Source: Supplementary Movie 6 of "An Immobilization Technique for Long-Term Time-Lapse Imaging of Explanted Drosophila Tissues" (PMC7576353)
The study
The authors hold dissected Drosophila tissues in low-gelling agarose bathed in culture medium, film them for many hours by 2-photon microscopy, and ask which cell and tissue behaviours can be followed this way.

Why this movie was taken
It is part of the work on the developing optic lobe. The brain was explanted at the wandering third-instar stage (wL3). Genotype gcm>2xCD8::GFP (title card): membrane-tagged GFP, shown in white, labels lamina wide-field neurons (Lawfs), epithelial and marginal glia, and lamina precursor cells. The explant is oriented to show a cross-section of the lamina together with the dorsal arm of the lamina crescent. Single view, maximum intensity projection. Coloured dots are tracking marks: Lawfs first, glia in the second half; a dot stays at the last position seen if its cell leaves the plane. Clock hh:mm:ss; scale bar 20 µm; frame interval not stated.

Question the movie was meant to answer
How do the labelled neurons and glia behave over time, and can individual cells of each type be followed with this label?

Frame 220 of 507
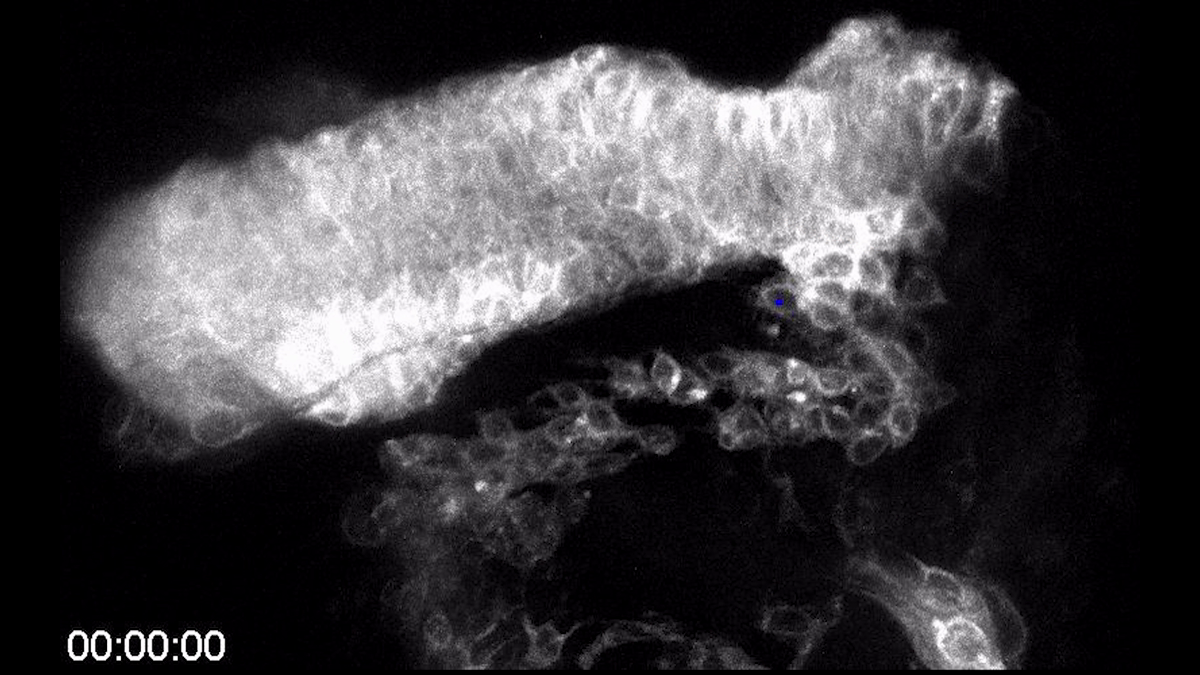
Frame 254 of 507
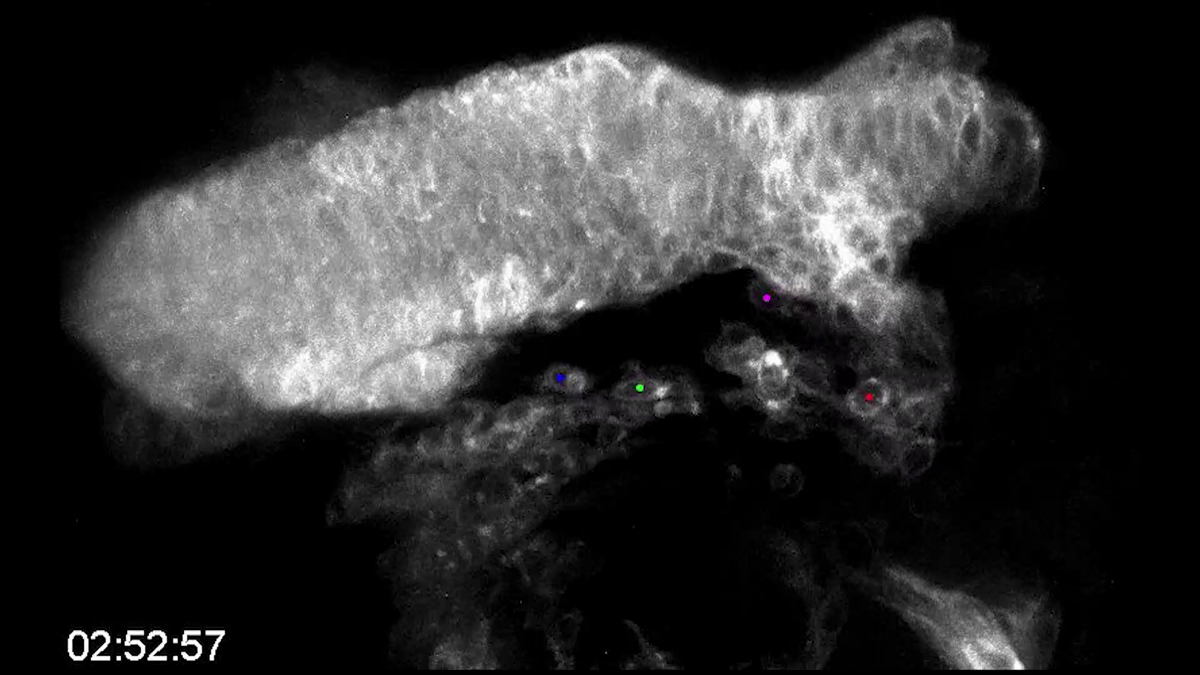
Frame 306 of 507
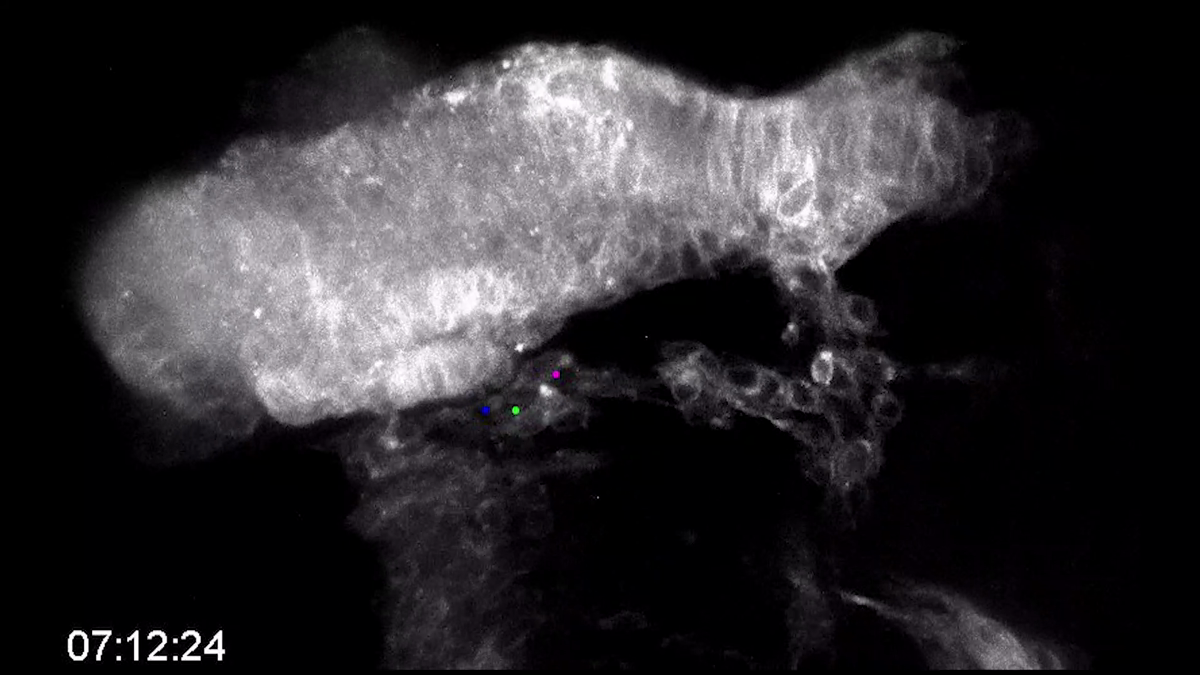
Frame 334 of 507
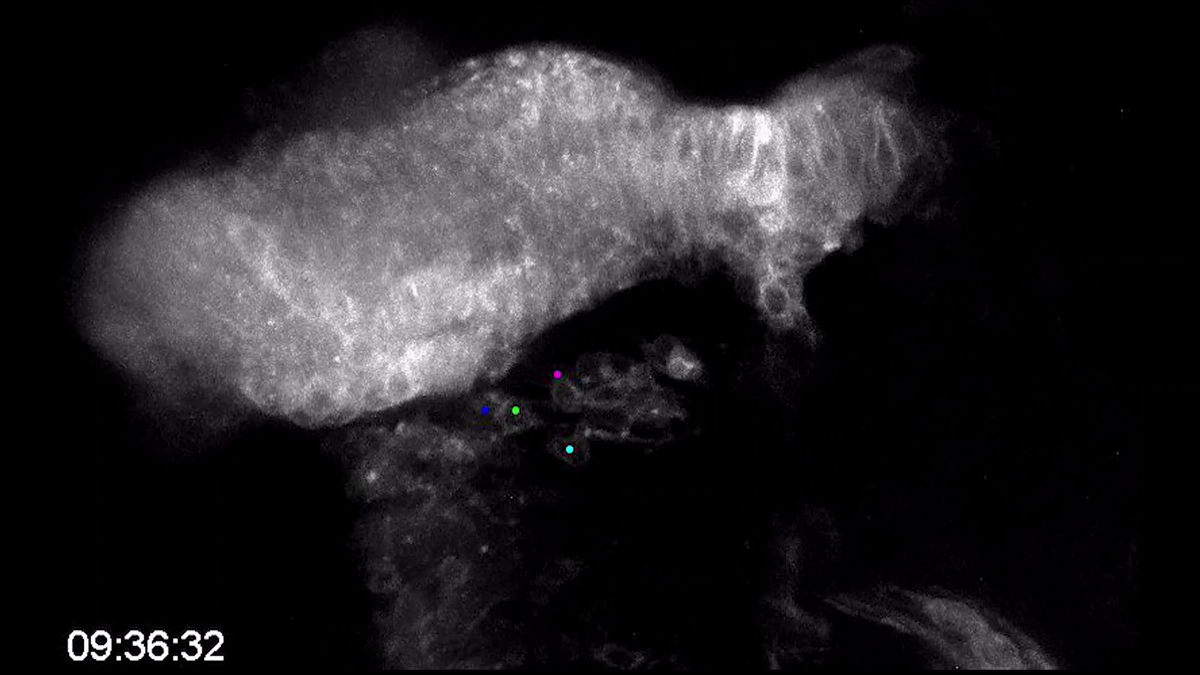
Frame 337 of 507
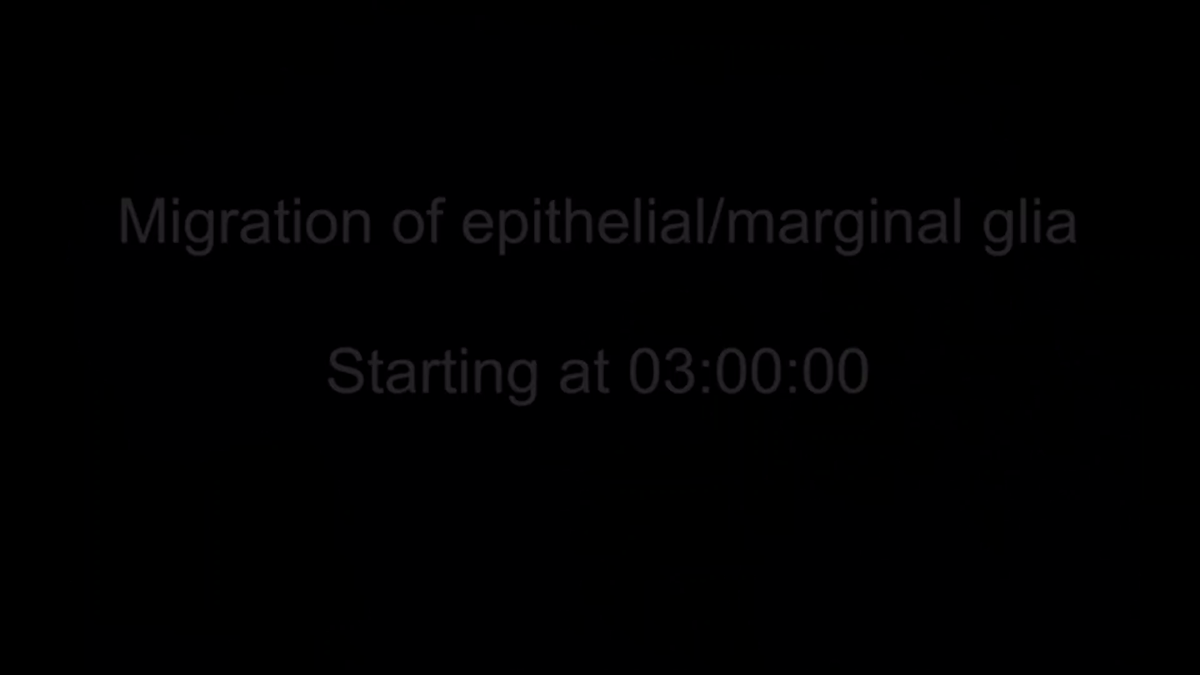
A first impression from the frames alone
One small corner of the domain appears to feed both solitary gap-crossing Lawfs and lamina-bound glia. Seen: the first tracked Lawf (00:00), the next (near 01:19) and a later one (02:52) are all marked near this corner and go straight across the unlabelled gap, while much of the stream goes round the outer bend. The first tracked glial cell is marked within roughly one cell diameter of the same place at about 04:33, then follows the lamina margin. Established from earlier work: Lawfs and lamina glia share a progenitor region. Inference: this may be a decision point where cells either adhere to the margin or let go into the gap, and Lawfs may have a direct route as well as a bend route. Trackers may simply have picked the cells easiest to see there.

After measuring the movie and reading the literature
Neurons and glia first marked near one corner
In one fly-brain explant, three of five tracked migrating neurons and both tracked glia are first marked within about one and a half cell widths of one another, but at different hours, and no cell is seen choosing a route, so this fits their known shared birthplace without showing a decision point.

The tests that would decide this cannot be run here: following unmarked cells failed its control, and depth and cell identity are not in a one-colour maximum projection. No other opened movie can test it (0 of 2). What follows concerns seven marked cells in one explant.

Lamina wide-field neurons (Lawfs) and the epithelial and marginal glia come from one precursor domain at the lamina's tip. The question was whether one corner of it feeds both, and whether cells choose their route there.

The coincidence of first marks is real. Three of five tracked Lawfs start within 25 px of each other and two of two glia within 12 px; the groups are 27-56 px apart, 0.7-1.5 cell widths (cell size by eye). But only two of the three Lawfs, blue and magenta, are seen leaving the cluster. Green is first marked as a dim cell already in the gap. Blue is one of an attached pair from about frame 227, so it is not solitary. The paths run obliquely along the top of the stream and join it.

Some evidence separates the classes. Marks are hours apart: 0 to 2:52 for these Lawfs, about 4:05 and 5:31 for the glia. Both glia move in or on the lamina margin, while blue and green Lawfs are 34-90 px below it from the start. By eye, no cell crosses from the corner in the sampled glial-period frames; Lawfs pass down a neck to the right.

Some goes the other way. Magenta starts level with the margin (-3 px) before dropping to +52. The neck's inner edge drifts left, and late in the glial period it lies near where the glia were first marked. The exits are not cleanly apart, and a shared exit zone remains possible. No cell is seen choosing.

The likely reading is ordinary: shared birthplace and layered routes put both exits at the domain's lamina-facing edge, and dots can begin only where cells separate from a saturated cluster. The source states the shared origin and that Lawfs migrate below the glia, citing Chen et al. 2016, and Figure 3 draws it. It also says dense labelling made glia hard to track. Left as possibly new is an inner short-cut by two of five Lawfs, which may be just the inner lane of a broad stream. The Chen and Suzuki papers could not be read, so their paths are unchecked.

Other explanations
1) A single decision point (adhere to the margin or let go): about 8%. For: starts 0.7-1.5 cells apart; magenta starts level with the margin. Against: 0 of 5 cells near the corner are seen choosing; classes are hours apart; tissue moves. The needed test (conversion of single corner cells, volumes, Repo and neuronal stain) cannot be run on this movie.
2) Two Lawf routes, inner short-cut and outer bend: about 15%. For: 3 of 5 tracks pass inside the bend, 2 seen leaving there; 1 of 5 (red) is first marked in the bend. Against: the short-cut tracks merge with the stream's upper edge and may be its inner lane; five chosen cells cannot give proportions. The needed test, flux of unmarked cells, failed its control.
3) Projection overlap, Lawfs and glia at different depths: not excluded. For: maximum projection; green and magenta are dim for their first ten or so frames (ring medians about 17-27 and 22-31). Against: blue touches the cluster and is brighter (68-83 at first), though that ring includes cluster light and later falls to about 34-65.
4) Track-selection bias: near certain as a contributor; the source says dense packing made glia hard to track.
These overlap, so the figures need not sum to 100%.

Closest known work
Nearest opened: PMC7576353, the source: same shared origin and layered routes. Left over: the measured closeness of a few exits and an inner-face exit by two cells, neither mentioned in the passages read. The source credits shared origin and Lawf migration to Chen et al. 2016 and Suzuki et al. 2016; title searches did not return these and one guessed id for Chen was not in the collection, so they are unread and may already plot such paths. PMC8097104 (opened): migratory progenitors of the inner proliferation centre, a different lineage. PMC11262793 (opened): medulla neuroblast switch to glia, a different lineage. PMC10619882 (opened): glial atlas, no match for Lawf or common progenitor.

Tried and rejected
Block-matching flow at corner, neck and bend: control on marked cells was poor (r 0.07-0.63), so neither its pattern nor its null is used. Dense optical flow returned nothing. Automatic corner and gap-edge detection jumped by tens of pixels with threshold, so distances to the corner are approximate and exits are compared by start-to-start distance. Cell-diameter segmentation merged with the cluster. A first margin script gave no output. My earlier statement that Lawfs in the glial period left at least 1.5 cells to the right is withdrawn: it was by eye and does not hold for the later frames. About one in three frames is a duplicate, which does not affect positions.

